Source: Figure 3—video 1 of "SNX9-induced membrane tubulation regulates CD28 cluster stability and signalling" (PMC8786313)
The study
The authors examine the membrane-binding BAR-domain protein SNX9 and the co-stimulatory receptor CD28 in human Jurkat T cells activated on cover glass coated with antibodies against CD3ε and CD28, which stands in for an antigen-presenting cell.

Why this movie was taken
It follows SNX9 molecules switched on in one place. It is a live confocal time series of one activated cell at its contact with the glass. Three panels, left to right: CD28-EGFP (cyan), SNX9-PA-mCherry (magenta), merge. PA-mCherry fluoresces only after 405 nm light, so magenta reports photoactivated SNX9 molecules, not all SNX9. The dashed outline in the left panel marks the region at the cell edge that was repeatedly illuminated; the text gives one illumination every 34 s. The caption says SNX9 knock-out cells (clone KO#4), but the label in the frames reads Jurkat WT, so the genotype is unsure. No clock or scale bar is visible in the frames supplied; frame interval and total duration are not stated.

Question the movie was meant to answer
Where is the photoactivated SNX9 signal over time, and how does its distribution compare with that of CD28?

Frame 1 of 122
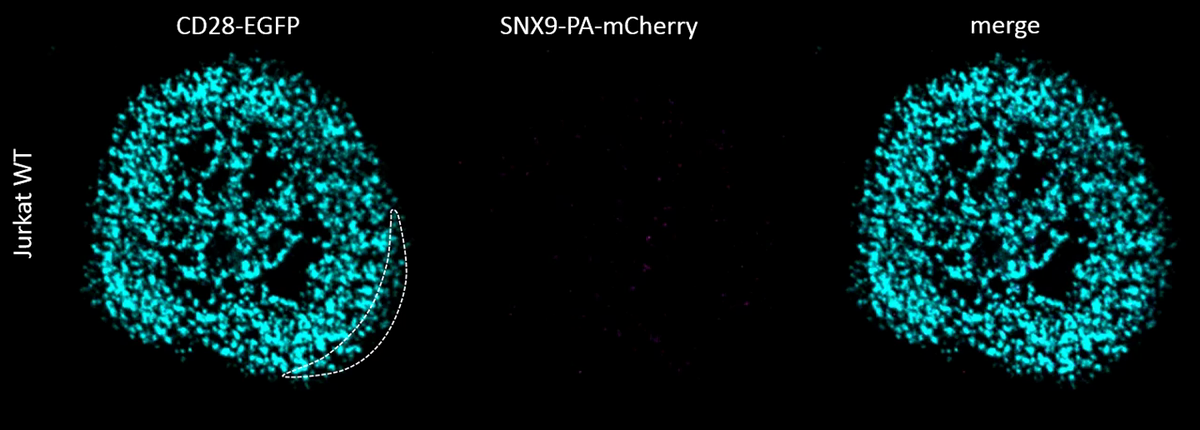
This T cell has already spread on antibodies to CD3ε and CD28, so its lower membrane forms a flattened, rounded contact that stands in for an immune synapse. There the T-cell receptor supplies the primary signal and CD28 the co-stimulatory one; in T cells generally, ligated receptors gather in small clusters where kinases and adaptors assemble and actin is remodelled. CD28-EGFP fits this active state: it is broken into dense puncta that reach the cell edge, with several CD28-poor gaps in the interior. Those gaps may be places where the membrane lifts off the glass or where vesicles sit close behind it, but this frame cannot tell.

SNX9 is a cytosolic protein that binds phosphoinositides and curved membrane through its PX-BAR module, and dynamin and N-WASP through its SH3 domain. Earlier work linked it to endocytosis, including that of CD28. Only faint, scattered specks appear in the SNX9 channel, probably background or a few already converted molecules. This shows that little SNX9 has been photoactivated, not that SNX9 is absent. Repeated illumination of the outlined edge will mark molecules there, testing whether they stay, disperse or accumulate elsewhere, and whether CD28 shares that pattern.

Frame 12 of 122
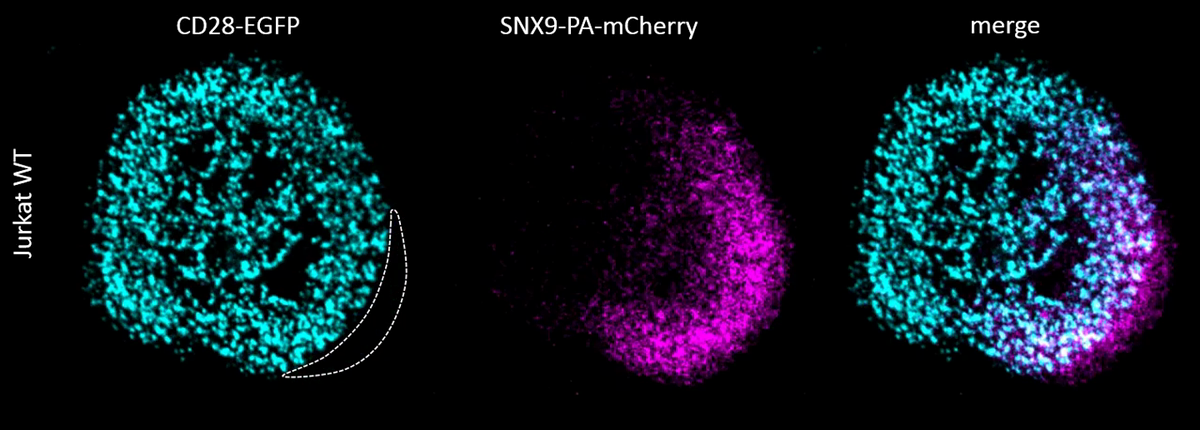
The T cell now carries a pool of photoactivated SNX9 that spreads well beyond the place where it was switched on. From almost nothing, SNX9 signal has formed a broad crescent, strongest just inside the outlined edge, running along the periphery and fading inward, with the far side nearly empty. This suggests that SNX9 moves through cytosol while pausing on membrane. A freely diffusing protein would normally even out within seconds, but with unknown timing after the flash, the gradient may simply be young, and stray 405 nm light may widen it.

CD28 behaves differently. Its puncta and gaps look much the same elsewhere, but the outlined rim has lost CD28-EGFP. SNX9 still reaches this edge, so the cell has not retracted; the 405 nm light has probably bleached EGFP. Within the crescent SNX9 is not smooth: its grains tend to fall on CD28 puncta, and inside the dark rim they fall where CD28 puncta stood before the flash. The receptor clusters have therefore probably kept their places there, merely unseen, and SNX9 gathers at the same membrane sites. Local membrane shape could produce part of this match without direct binding.

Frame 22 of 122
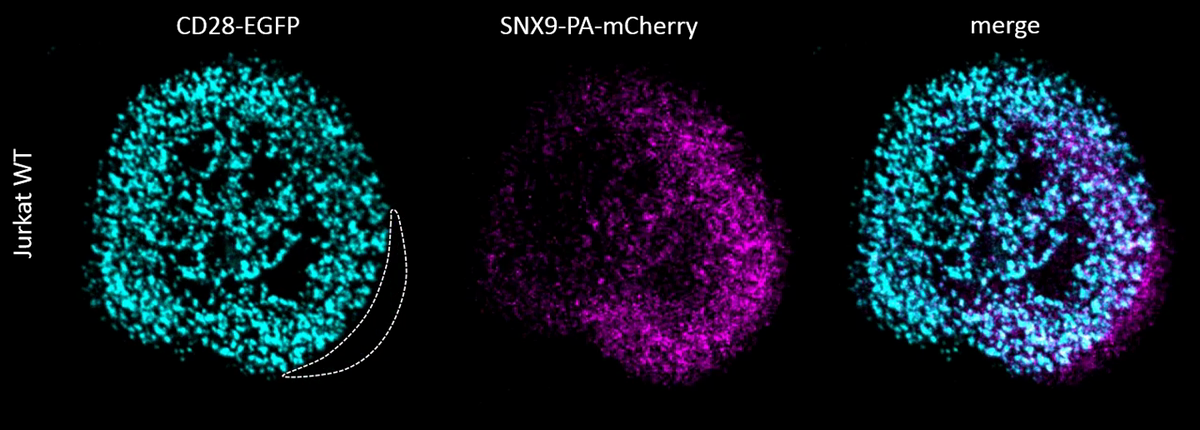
Photoactivated SNX9 is evening out across the contact. The crescent beside the activated edge has dimmed by about a third while SNX9 has appeared across the interior and at the opposite periphery, which was nearly empty. The SNX9 signal summed over the whole contact has not fallen, so molecules are leaving the edge and dispersing, probably through cytosol, rather than bleaching or moving out of focus. This supports the earlier view that the steep gradient was young. A clear gradient remains, so spreading is incomplete, perhaps because SNX9 pauses on membrane.

CD28 puncta barely change and the rim has not refilled, so receptor moves far more slowly than SNX9. As SNX9 arrives it settles unevenly: it is about 1.6 times denser on CD28 puncta than between them, so its overlap with CD28 is more than shared area. SNX9 is also sparse in the larger CD28-poor gaps, which lifted membrane or a large vesicle could explain, as could a lack of binding sites.

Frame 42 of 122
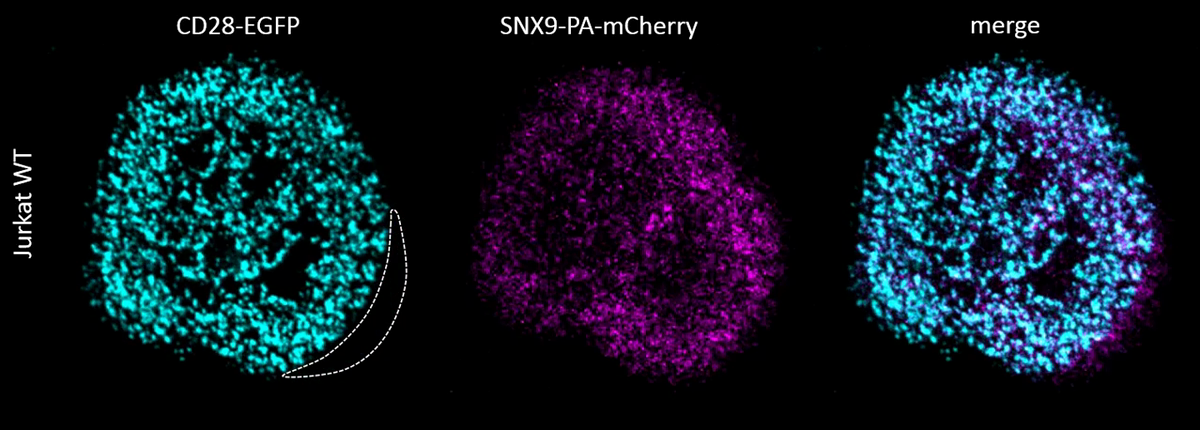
Photoactivated SNX9 keeps redistributing through the cell. Specks have become denser on the far side, still sparse at the last note, while the crescent beside the activated edge has thinned; a 2- to 3-fold excess remains there. The total SNX9 signal stays nearly constant across these images, so little is being added or bleached. The cell is sharing out one activated batch, with no sign of another flash yet. Because each image is held for several frames, the speed cannot be read directly, but a lasting excess would fit transient membrane binding.

A small group of brighter SNX9 spots has appeared inside the contact, near the large CD28-poor gap, at a place rich in CD28. It could be SNX9 gathering on a membrane patch or vesicle, but one strong appearance cannot exclude chance. The gap itself holds only about a third as much SNX9 as its surroundings.

CD28 puncta hold their places and the bleached rim stays empty, so SNX9 is far more mobile than receptor. Much of their wider overlap reflects SNX9 dispersal, but SNX9 remains denser on CD28 puncta than between them, now on the far side as well.

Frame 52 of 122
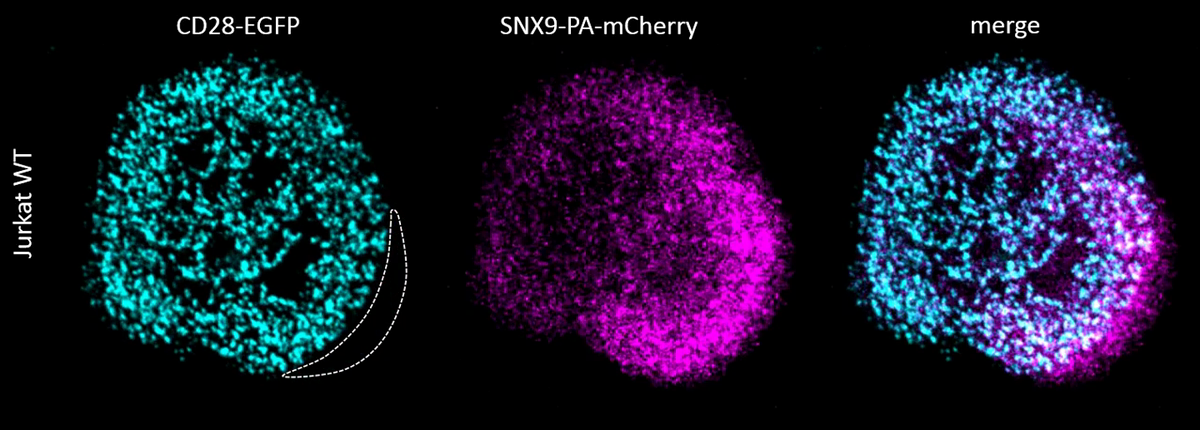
A fresh batch of SNX9 has been switched on at the edge of the T cell. The crescent beside the activated region rebounds to well above its earlier brightness, and the far side rises by about 30%. The total SNX9 signal nearly doubles in one image step, which only a new 405 nm flash explains; already-marked SNX9 gathering here would have left the total unchanged. This flash adds about as much signal as the first, so the dark pool is not close to exhausted. Unactivated SNX9 has probably flowed back into the edge, as expected of a protein that exchanges through cytosol, although the first flash may also have left some molecules there unconverted. Four images separate the two flashes, so at 34 s per cycle each image lasts about 8.5 s.

The new SNX9 already extends inward past the outline, through fast spread, stray light or both. The interior spots no longer stand out as a group, so their excess was short-lived. Faint SNX9 now lies over the large CD28-poor gap, weakening the idea that it fully excludes cytosol.

CD28 puncta stay put and the rim remains empty, with further EGFP loss in a thin strip just inside the outline. Overlap is strongest here because SNX9 was activated here, but its grains again follow CD28 puncta.

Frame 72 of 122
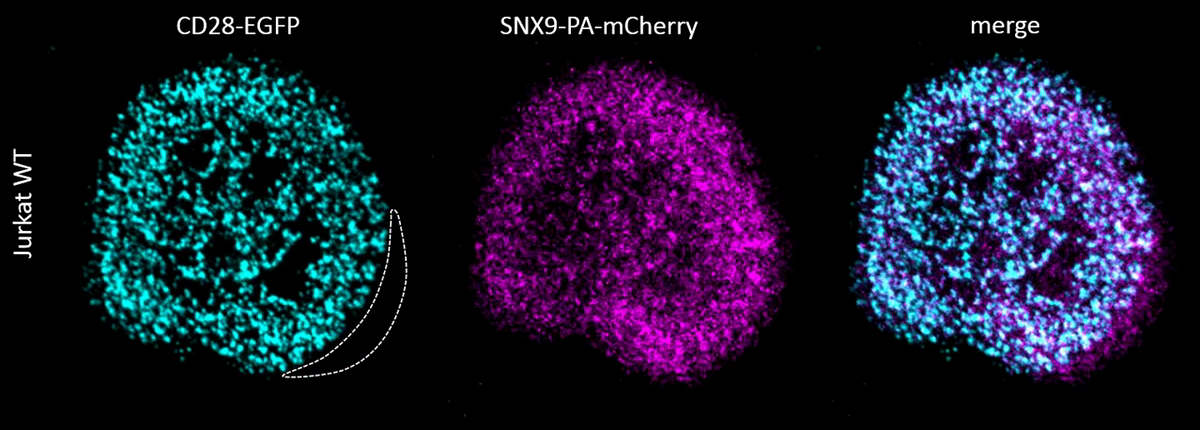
The new batch of SNX9 is leaving the activated edge and spreading through the T cell. The crescent fades in two steps while SNX9 becomes denser in the interior and on the far side, leaving about a 2-fold peripheral excess. The total signal changes by only a few percent, so bleaching contributes little and dispersal through cytosol is the best explanation. Repetition of the first cycle supports this. If the last rebound marks one 34 s flash cycle, these two steps take about 17 s and roughly halve the excess, slower than expected for free diffusion alone and compatible with brief membrane binding.

One compact SNX9 spot beside the large CD28-poor gap keeps its place and grows distinct. It sits on a strongly CD28-rich patch, so it is more likely a site that retains SNX9 than chance. SNX9 remains sparse over CD28-poor gaps, consistent with partial exclusion by lifted membrane or organelles, or with few binding sites. CD28 puncta stay in place and the rim unfilled. Overlap broadens as SNX9 spreads, and SNX9 is about 1.5 times denser on CD28 puncta than between them, so it gathers at these sites across the contact.

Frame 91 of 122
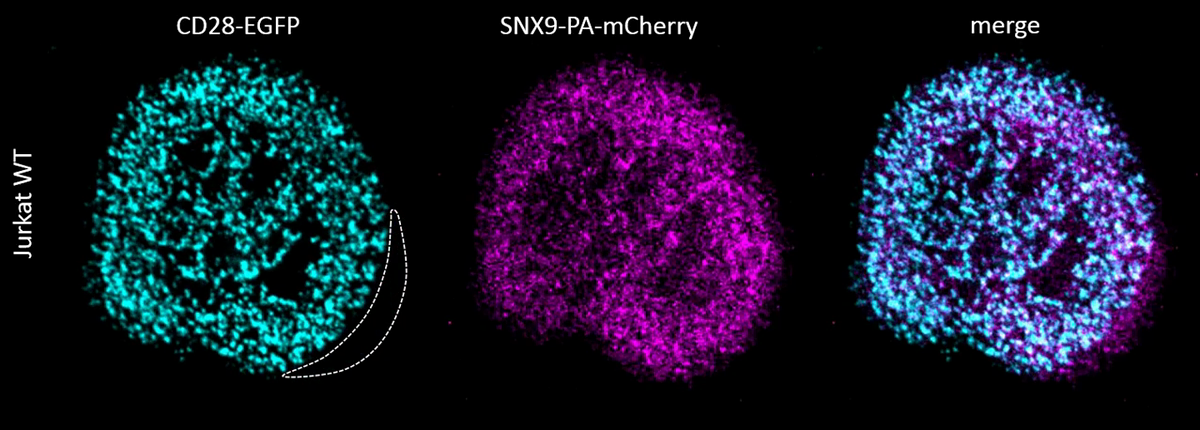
The photoactivated SNX9 is still dispersing through the T cell, now more slowly as its gradient runs down. The interval contains one visible step: the lower part of the crescent thins and the periphery becomes more even, while a patchy excess lingers inside the activated edge and the far side gains a little. With no rebound at the edge, there is no sign of a new flash.

The SNX9 grain is partly renewed between images, through exchange or noise, and partly repeated at the same places, many of them CD28 puncta. The compact spot beside the large CD28-poor gap, on a CD28-rich patch, again stays put and remains distinct. Lasting sites through which SNX9 molecules pass would explain both features; a vesicle or curved membrane patch could be such a site.

SNX9 now broadly resembles CD28, with a dense periphery and sparser interior areas. Shared cell geometry could explain that large-scale likeness, but not the match of SNX9 grains to individual CD28 puncta. CD28 puncta hold their places and the rim stays unfilled. SNX9 thus appears to accumulate at CD28 sites, though whether it binds CD28 itself is not shown.

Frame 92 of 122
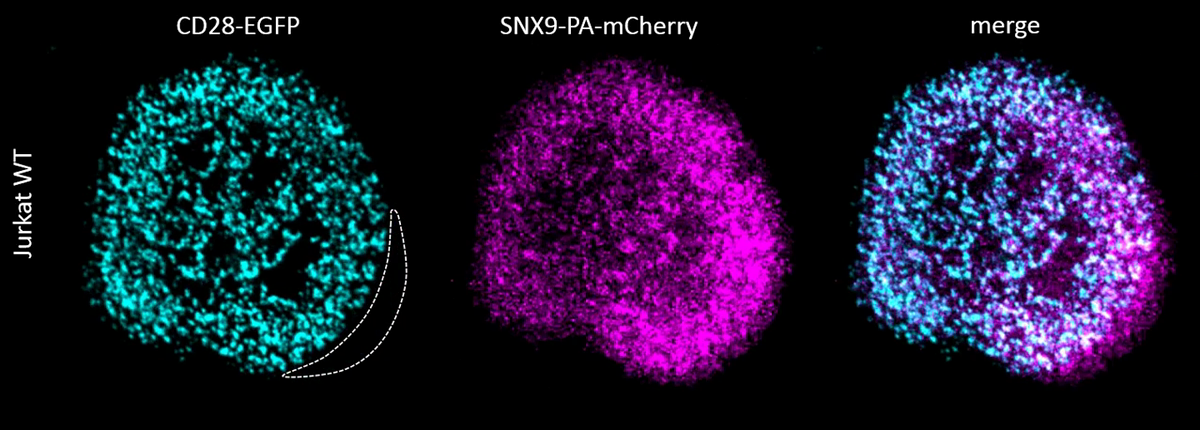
A third pool of SNX9 has just been switched on at the T cell's edge. Within one image step the crescent rebounds sharply along the activated periphery, while the opposite side hardly changes and the total signal jumps, so a new 405 nm flash explains this better than marked SNX9 returning. The jumps recur about 40 frames apart; if that is the stated 34 s cycle, the preceding dispersal did take tens of seconds. Dark SNX9 has evidently kept resupplying the edge, but this flash adds only about two thirds as much signal as each of the first two, so the reserve is probably shrinking.

The strongest SNX9 again lies inside the outline. CD28-EGFP loses about a fifth of its signal in a thin strip just inside the outline, so some 405 nm light spills over; deeper in, loss is little greater than across the cell, yet SNX9 rises strongly. Rapid inward spread or weak stray activation could explain that. The compact spot near the large CD28-poor gap persists in place but is less distinct, perhaps a site retaining SNX9.

CD28 puncta stay put and the rim remains unfilled, which repeated bleaching would help to maintain. Their stronger overlap with SNX9 near the edge follows activation there, but the new SNX9 is again densest on CD28 puncta.

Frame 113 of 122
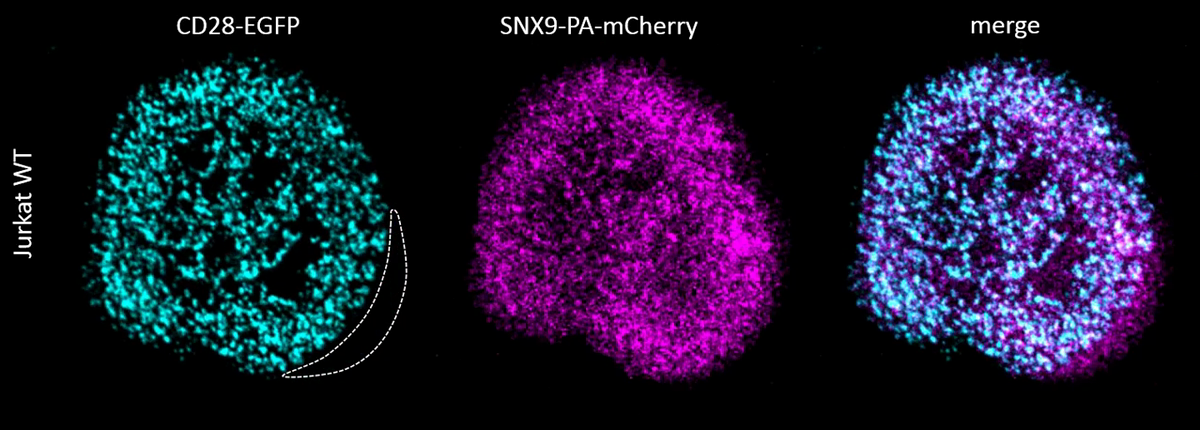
The third SNX9 pool is spreading through the T cell as the first two did. The crescent thins in two steps while SNX9 fills the interior and the opposite side; this distant gain, with only about a 6% fall in total signal, again favours dispersal through cytosol over bleaching. If 40 frames equal 34 s, each step is about 8.5 s, so the excess at the edge roughly halves within 17 s.

The crescent thins along its whole length, leaving a compact SNX9 focus near the upper end of the activated edge. The focus lies on a dense CD28 patch and was already the brightest place there before this flash, so it is a recurring site rather than a remnant of uneven dispersal. Membrane binding or local actin may retain SNX9 there, but thicker cytosol or stronger activation could look the same. Beside the large CD28-poor gap, the small spot keeps its place on its own CD28-rich patch.

SNX9 over that large gap has reached about 60% of the surrounding level but stays near 40% in another farther inward, suggesting the gaps differ in what lies above them. CD28 puncta hold their places and the rim stays unfilled. SNX9 remains densest on CD28 puncta, so its spread through the cell ends in accumulation at these sites, not an even haze.

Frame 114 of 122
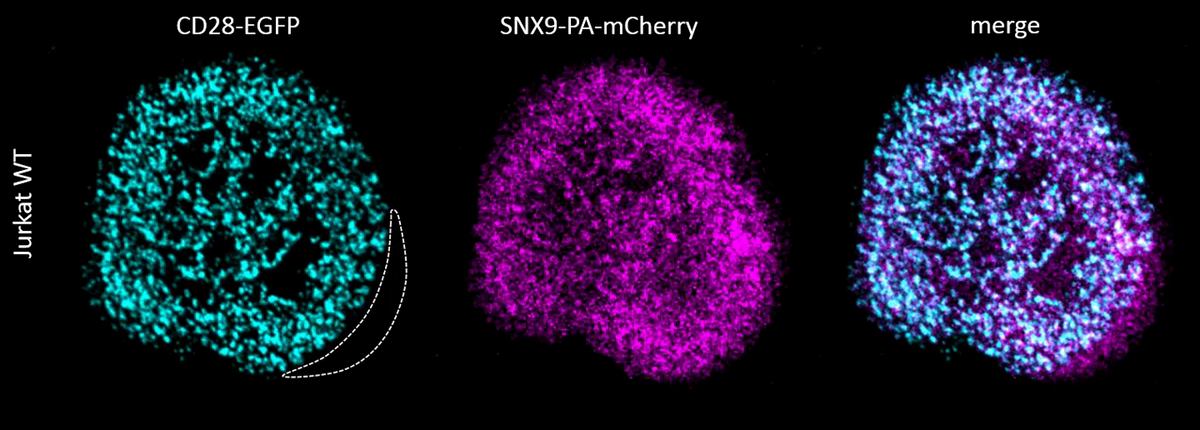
The T cell shows no visible change here: the SNX9 gradient, the compact focus near the upper end of the activated edge, the CD28 puncta and the unfilled rim all match the last note. Even the fine SNX9 grains, which partly changed between earlier images, are the same, so this is almost certainly one held image rather than a new time point. It therefore does not show that SNX9 has reached a steady state, and it adds no further support for the focus or the spot beside the large CD28-poor gap being stable binding sites.

The standing reading is unchanged. SNX9 activated at the edge has spread through most of the contact, probably through cytosol with brief membrane visits, and collects at CD28 puncta that keep their places. Direct binding to CD28 is not shown.

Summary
SNX9 behaves as a mobile, cytosol-exchanging protein that collects at lasting CD28 puncta in this activated T cell. At frame 1, almost no SNX9 is photoactivated. At frame 12, SNX9 switched on at the outlined edge forms a crescent that fades inward. By frames 22 to 42, it thins while SNX9 reaches the interior and far side, with the total signal nearly constant, so molecules move rather than bleach. Abrupt jumps in the total at frames 52 and 92 mark new 405 nm flashes. The first two flashes add similar amounts and the third about two thirds as much: dark SNX9 resupplies the edge, but the reserve is probably shrinking. Each flash is followed by the same spreading, visible at frames 72 and 113.

If rebounds 40 frames apart mark the stated 34 s cycle, each image lasts about 8.5 s and the edge excess roughly halves in 17 s or less. This is probably cytosolic diffusion slowed by brief membrane binding.

CD28 puncta hold their places throughout, and the rim, bleached by the first flash and probably again by later ones, never refills. Frame 114 repeats a held image.

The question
Photoactivated SNX9 starts at the illuminated edge, spreads through most of the contact, and is topped up by later flashes. It keeps a modest excess near that edge. Frames 12, 22, 72, 92 and 113 show this clearly.

SNX9 also resembles CD28 in detail. After each flash and throughout dispersal it is about 1.4 to 1.7 times denser on CD28 puncta than between them, a match that vanishes if one image is displaced. In the bleached rim, SNX9 grains fall where CD28 puncta stood before the flash. Shared cell outline cannot explain this. In related movies of the study, with one cell for each receptor, SNX9-EGFP matched CD28 puncta but hardly matched TCRζ, which argues against a feature common to all surface receptors. The movie therefore supports accumulation of SNX9 at CD28 sites, while much SNX9 lies outside them. It does not show direct binding, and membrane shape or local lipids could recruit SNX9; in other cells, phosphoinositide-binding mutants of SNX9 become soluble (PMC5481832). The conflicting genotype label leaves open whether unlabelled SNX9 competes for sites.

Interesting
1. The bleached CD28 rim does not refill, yet SNX9 still marks the old CD28 pattern there. The clusters probably persist while their EGFP is dark. Receptor need not be locked in place: in related movies, CD28 bleached in small spots largely recovers over minutes in cells without added SNX9-mCherry, and CD28 activated at one edge gradually appears in puncta across the contact. Repeated flashes also rebleach this rim. I am fairly confident of the persisting pattern, less so of the cause. A single bleach of the rim, followed for minutes with and without SNX9, would test this.

2. A compact SNX9 focus near the upper end of the activated edge recurs at one place from frame 32 onward, as does a small spot beside the large CD28-poor gap. Both lie on CD28-rich patches. Curved membrane, actin or an endocytic site could retain SNX9, but at the edge thicker cytosol or uneven activation could contribute. Confidence is moderate that the sites last and low for their cause. Flashing another edge, with a cytosolic PA-mCherry control and a membrane-binding SNX9 mutant, would separate these.

3. CD28-poor gaps stay SNX9-poor to different degrees: late SNX9 reaches about 60% of the surrounding level over the large one and 40% in another farther inward. Some may be receptor-free membrane, others sites where an organelle or lifted membrane excludes cytosol. Confidence is moderate for the depletion and low for the difference and its cause. Membrane and organelle markers with TIRF or interference reflection would test this.

